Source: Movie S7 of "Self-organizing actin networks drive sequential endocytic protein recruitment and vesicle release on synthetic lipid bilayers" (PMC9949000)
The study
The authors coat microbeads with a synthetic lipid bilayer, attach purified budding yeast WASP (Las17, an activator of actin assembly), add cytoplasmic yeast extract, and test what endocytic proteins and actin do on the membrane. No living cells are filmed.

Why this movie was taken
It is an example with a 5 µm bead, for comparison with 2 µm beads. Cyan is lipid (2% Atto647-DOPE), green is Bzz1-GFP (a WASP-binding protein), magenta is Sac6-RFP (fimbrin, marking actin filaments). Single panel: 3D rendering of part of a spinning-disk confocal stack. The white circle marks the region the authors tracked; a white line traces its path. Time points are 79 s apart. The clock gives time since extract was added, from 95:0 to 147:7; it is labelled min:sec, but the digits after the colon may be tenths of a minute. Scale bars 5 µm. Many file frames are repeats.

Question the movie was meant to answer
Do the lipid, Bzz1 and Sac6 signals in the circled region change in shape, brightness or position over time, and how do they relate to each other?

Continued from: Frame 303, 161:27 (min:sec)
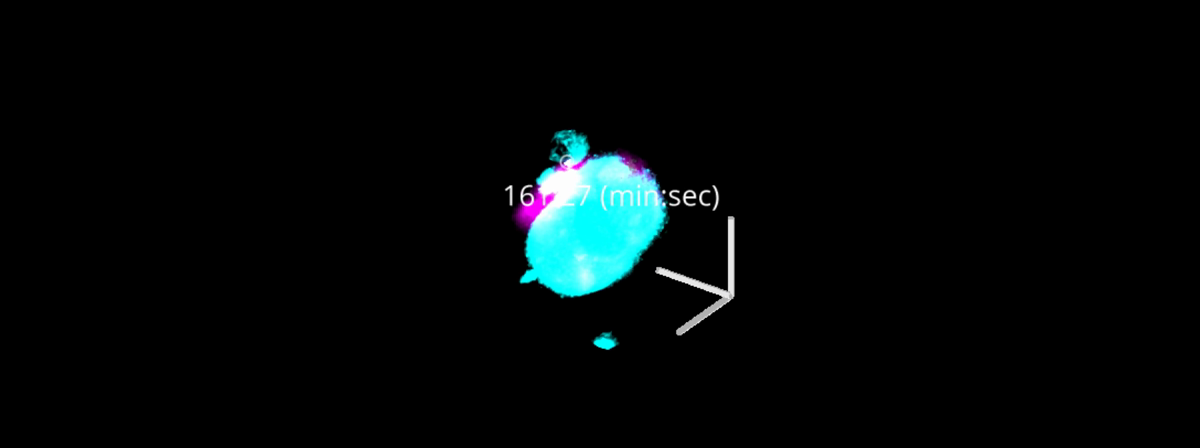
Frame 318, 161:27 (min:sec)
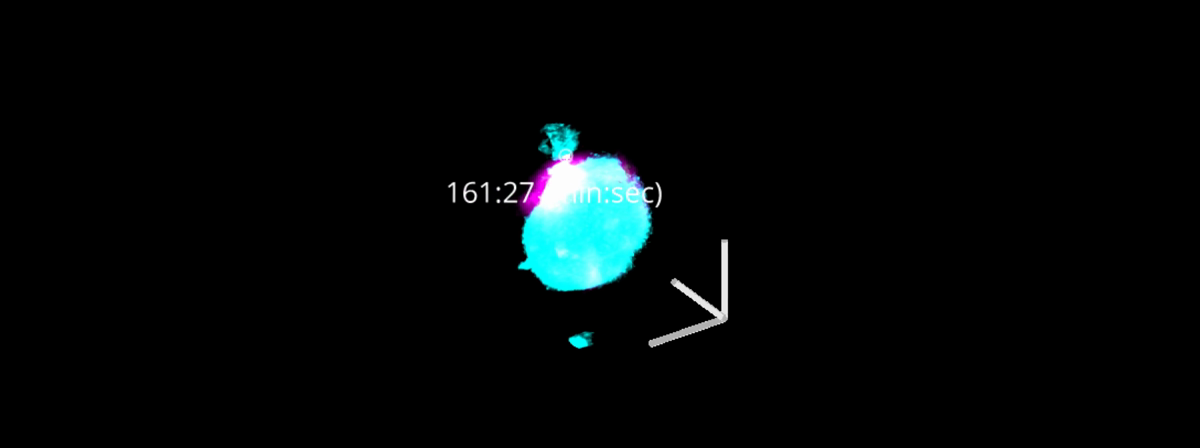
The assembly is still held at 161:27, so neither actin nor membrane changes, but the turn tests how the circled lipid sits relative to the upper knob.

The circle now lies where the knob tapers toward the dense Sac6 network, which makes it look like a neck or an attachment. However, it shifts from one side of the knob's base toward the other as the view turns, so it and the knob's main body lie at different depths. With the separation seen from the front, this argues that the knob and the tracked lipid are separate bodies. The bright mark in the circle is the drawn track, so it shows no lipid connection.

The cleft bulge's outer lobe merges into the Sac6-lipid overlap, and the lower cap appears to run continuously toward the circle. Depth overlap could create both effects, so neither shows actin enclosing the bulge or the caps joining. A separate, thinner Sac6 patch remains across the upper end, supporting uneven network coverage. The lower bump and detached lipid still lack obvious Sac6, and Bzz1 remains unresolved.

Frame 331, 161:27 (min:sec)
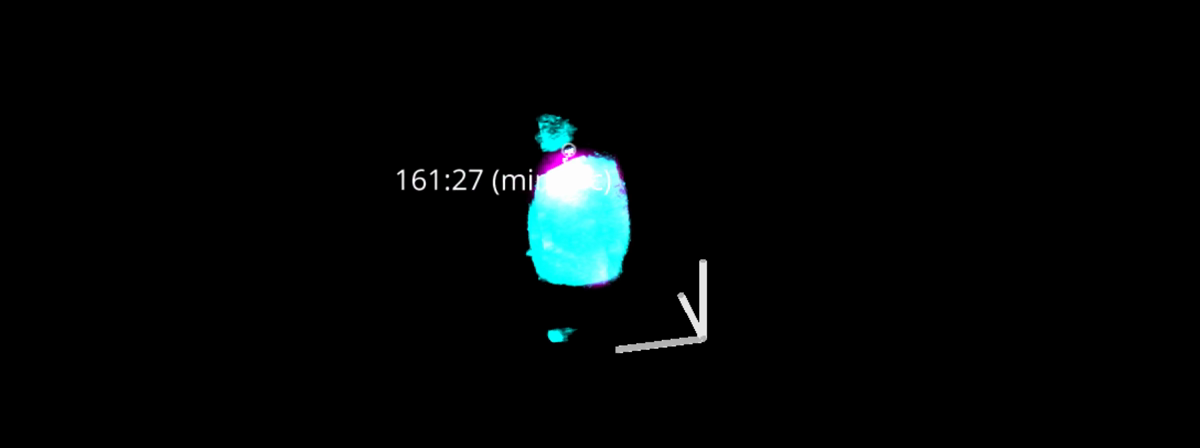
The assembly is still held at 161:27, so neither actin nor membrane changes, but this turn gives the clearest view yet of the circled region's position.

The circle now stands off the bead's bright surface, with Sac6-rich, lipid-poor network around its base and between it and the bead. That supports lipid carried outward on network assembled beneath it. The short, bright, crooked line from the bead, and the bright knot where it ends inside the circle, are the authors' drawn track rather than a membrane neck and its bud. They support net outward displacement followed by little movement, but not a tether. Only dim signal at the circle's outer side may be the lipid itself, so how deeply actin buries it cannot be judged here.

The upper knob now lies to one side of the circle, with Sac6 between the knob and the bead, so the two are clearly different objects. The far-end Sac6 reappears as a thin rim. Bzz1 remains unresolved, since Sac6-lipid overlap also saturates.

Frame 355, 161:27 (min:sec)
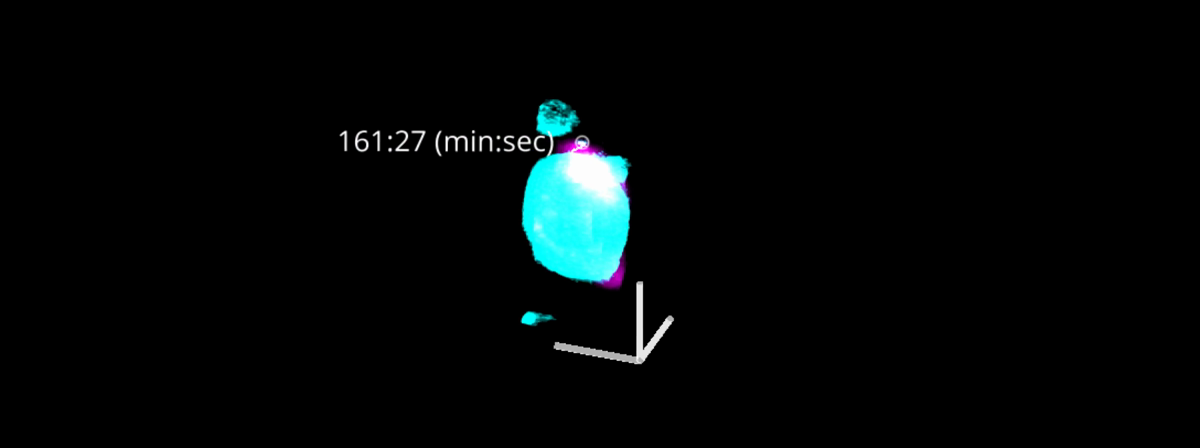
The assembly is still held at 161:27, so neither actin nor membrane changes, but a second edge-on pass shows what each lipid body touches.

A clear gap opens between the upper lipid knob and the Sac6 network. The knob is therefore probably a separate vesicle cluster or loose membrane nearby, and my suggestion that actin in the gap lifted or holds it now looks wrong. The circled region behaves differently: it keeps its place just off the bead, with Sac6 around and beneath it throughout the turn. The drawn track hides most of the lipid there, but its position again fits lipid carried on network assembled below it, although lipid stuck in the network would look the same.

The far-end Sac6 patch widens again beyond the membrane with no visible lipid inside. A small lipid bump emerges on the upper shoulder with Sac6 beside its base, perhaps the cleft bulge. Both bead sides become straight edge-on, so the stack probably cuts off membrane and actin at both faces. Bzz1 remains unresolved.

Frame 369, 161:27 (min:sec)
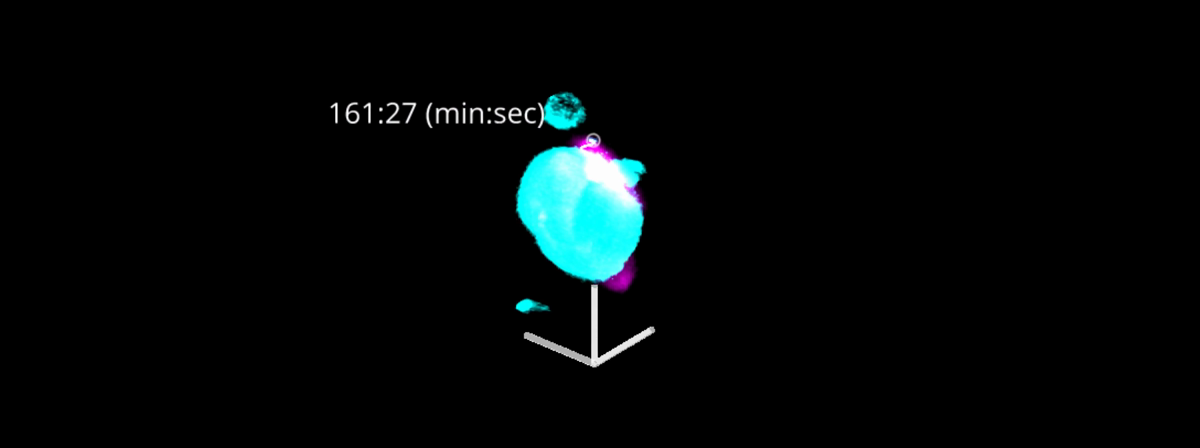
The assembly is still held at 161:27, so neither actin nor membrane changes, but this turn brings the upper-shoulder lipid bump into profile on the Sac6-rich side.

The bump now projects clearly from the bead, with dense Sac6-lipid overlap at its base, a Sac6 fringe on either side and little Sac6 at its tip. This matches the arrangement of the cleft bulge between its two caps, making that identification more likely. Its earlier merging into the overlap was therefore perspective, not enclosure by actin. Network at the base could push or anchor this membrane, but its early outward shift remains the only evidence of movement.

The circled region stays just off the bead with Sac6 beneath it, while the gap to the upper knob persists, so the tracked lipid, unlike the knob, appears associated with the network. The far-end Sac6 widens into a rounded lobe without visible lipid, again showing that outgrowing network need not carry membrane. Bzz1 remains unresolved.

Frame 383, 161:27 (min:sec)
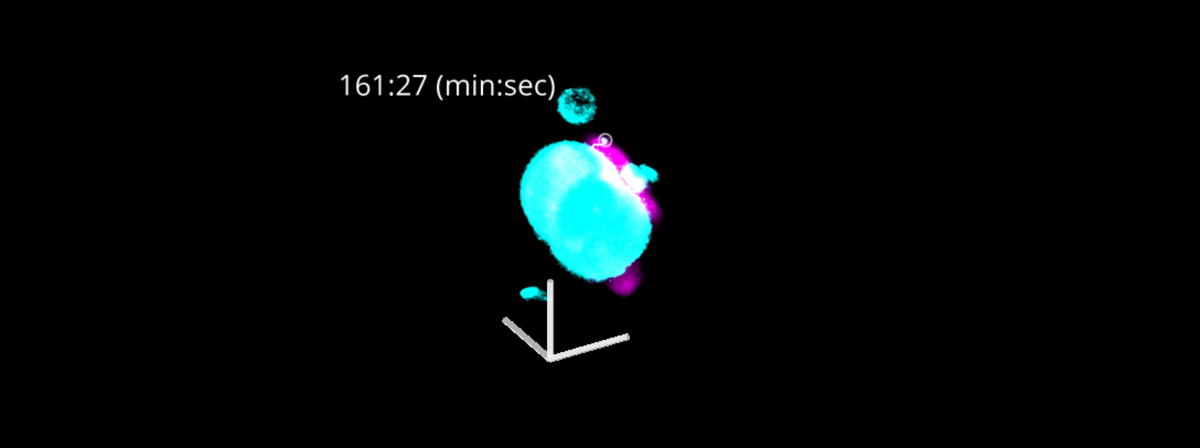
The assembly is still held at 161:27, so neither actin nor membrane changes, but the turn brings the Sac6-rich flank into profile and shows how the network is layered around the cleft.

As the bright overlap on the bead face narrows to a strip, Sac6 widens into an upper cap reaching the circled region and a lower cap, with the lipid bump between them. This restores the early cap-bulge-cap arrangement, so the bump is almost certainly the cleft bulge. Its inner part overlaps Sac6, its outer lobe stays largely free, and a thin Sac6-rich seam partly separates it from the bead. Network assembled in that seam could have pushed the bulge outward, though a neck may be hidden and the seam shows only from some angles.

The circle remains near the upper cap's outer edge, consistent with lipid carried on network growing beneath it, although the drawn track covers the lipid. The opposite flank shows no Sac6 beyond the membrane, but a dimmer Sac6 patch still overlies the upper lobe's shoulder. Bzz1 remains unresolved.

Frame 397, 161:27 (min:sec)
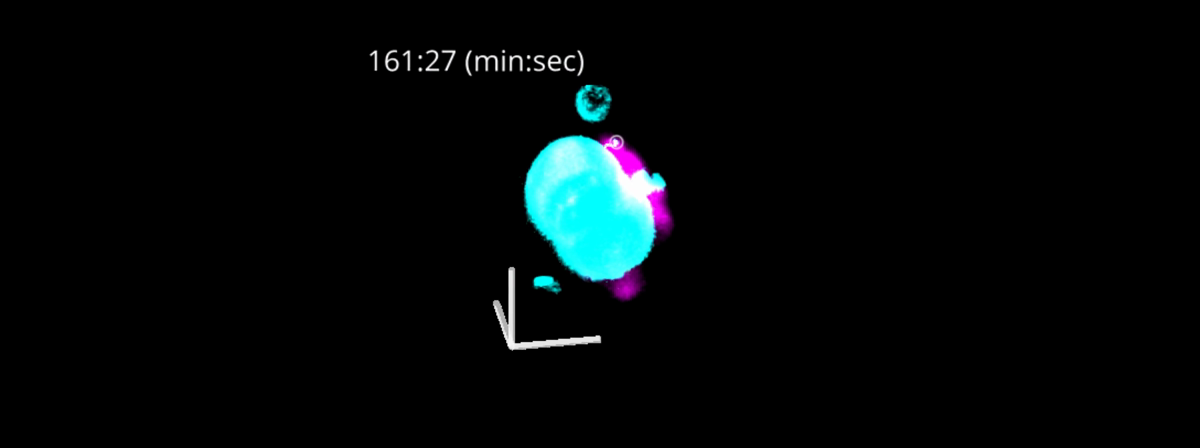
The assembly is still held at 161:27, so neither actin nor membrane changes, but the turn tests how the cleft bulge joins the bead. The thin Sac6-rich seam beneath it closes into continuous Sac6-lipid overlap, while its forked outer lobe stays largely free of Sac6. My suggestion that network filling a gap had pushed the bulge outward therefore still depends on viewing angle, and an attached membrane base remains equally possible.

The Sac6 caps on either side of the bulge broaden into view. The circled region stays at the upper cap's outer margin, again consistent with membrane carried on network growing beneath it. Overlapping rounded outlines support two touching beads. Faint pale spots near their overlap carry Sac6 signal, because saturated lipid can be made paler only by added Sac6; they may be small actin patches on the membrane between the lobes. They say nothing about Bzz1, which remains unresolved. The upper knob's straight-cut edge suggests the rendered volume clips it, making its true shape uncertain.

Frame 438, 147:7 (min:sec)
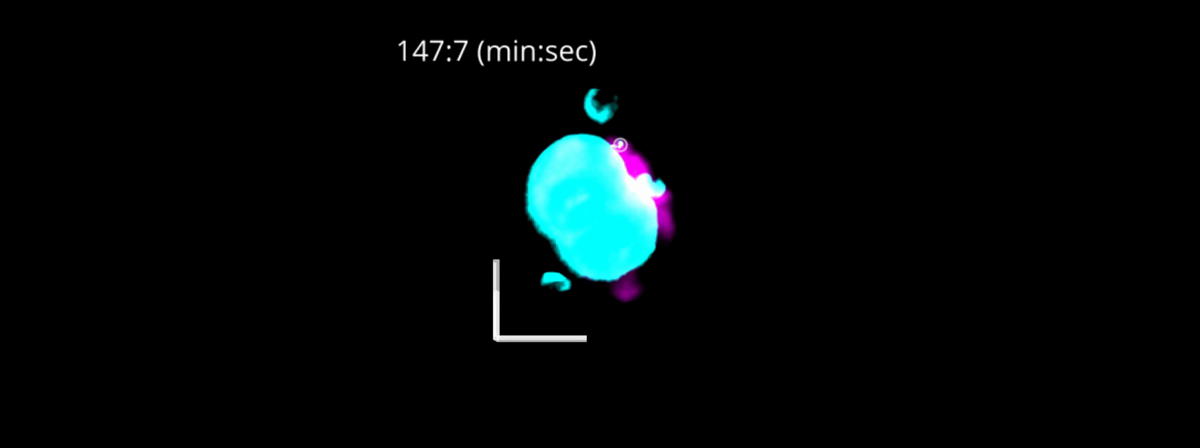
The clock now runs backward from 161:27 to 147:7, so the actin network is not disassembling: the movie is replaying the same minutes in reverse.

Read in true time order, the Sac6 network gains signal without clearly advancing. Sac6 beyond the membrane rises by roughly 30% in the lower cap and 50% in the far-end patch from 147 to about 160 min, while the cap edges move no more than about 0.1 µm. This supports the earlier picture of filaments or crosslinker accumulating in a stalled network, though display rescaling could contribute.

The circle and the cleft bulge keep their positions, so late Sac6 gain does not carry membrane measurably farther. The drawn track hides the circled lipid in this replay. Any actin-driven displacement therefore belongs mainly to the earlier growth phase.

The upper knob is a crescent until about 159 min and becomes a grainy ring only at the last two time points, when lipid edges grow grainier everywhere. That change is therefore probably imaging or rendering, and my reading of the knob's patchiness as a vesicle cluster now looks weak. The separate lower body loses its curled edge more gradually, without visible Sac6, probably by drifting or being clipped. Bzz1 remains unresolved.

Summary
In this cell-free system, membrane-bound Las17 triggers actin assembly from yeast extract, and Sac6 marks the crosslinked network. In cells, similar networks push endocytic membrane inward. Here, the network grows away from a supported bilayer, probably on two touching 5 µm beads.

At 95 min, Sac6 is already concentrated at the cleft between them, beside a lipid bulge, with fainter patches on the upper lobe's outer shoulder and at the lower lobe's far end. From about 99 min it spreads beyond the membrane, forming caps flanking the cleft and a far-end patch that reach roughly 1 µm outward. This fits new filaments forming near the membrane and pushing older network outward, although insertion sites are not visible. The circled membrane domes at about 103 min, rounds up and moves outward about 0.5 µm by 118 min; the cleft bulge moves about 0.8 µm over the same period. Advance then slows and almost stops after about 144 min, while Sac6 still brightens.

At 161:27 the clock stops and the view rotates. The return to earlier times is reversed playback, not disassembly. It reaches 95:0, where the view turns again before time replays forward.

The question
Mostly for lipid and Sac6, partly for Bzz1. Circled lipid passes from smooth membrane to a dome, to a spot on a narrowing base by about 110 min, to a round spot just off the bead by 118 min, as Sac6 grows beneath and around it. Later a Sac6-filled gap separates it from the bead with no visible neck, and it fades and stays still while the network stalls. This sequence fits actin-associated budding from the bilayer. A thin tether could be hidden by the circle or lost as lipid dims, and no actin-free comparison shows that actin caused it. The bright line and knot in the circle from 161:27 onward are the drawn track, so the rotated views give only the lipid's position, with Sac6 around and beneath it. Bzz1 inside the circle is not answered, because lipid saturates it. On the rim at 95:0, however, Bzz1 lines the flank from the circle to the cleft and marks the far end and outer shoulder, the same regions where Sac6 lies. The second turn at 95:0 also shows a clear Bzz1 patch at the upper end with almost no Sac6 in it; at 161:27 Sac6 occupies most of that place and little Bzz1 is detectable. Bzz1 therefore precedes Sac6 at least there, as in the study's sequential-recruitment movie, but its later loss could include bleaching.

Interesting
1. Actin outgrowth and lipid displacement can separate. The far-end Sac6 patch extends beyond the bead without visible lipid, so moving membrane may require local attachment or weak membrane-bead adhesion. Moderately sure; dim lipid could be missed. Test by varying bilayer fluidity or adding actin-membrane linkers, with unsaturated imaging.

2. Actin grows out at a few sites where Bzz1 traces were already present at 95 min, most strongly beside the cleft. Bzz1 may mark patches of active Las17 or help concentrate it, and bead contact might favour them. Fairly sure of the shared location, unsure of its cause, because most Bzz1 is masked by lipid and the stack is clipped. Test with labelled Las17, extract lacking Bzz1, single beads and full stacks.

3. Between about 147 and 160 min Sac6 outside the bead rises by about a third to a half while network edges barely advance. Crosslinker may load onto existing filaments, or assembly may be balanced by turnover or resistance. Low to moderate confidence, because display scaling could contribute. Test by measuring raw Sac6-to-actin ratios, using two-colour actin pulses and bleaching Sac6 to follow recovery.

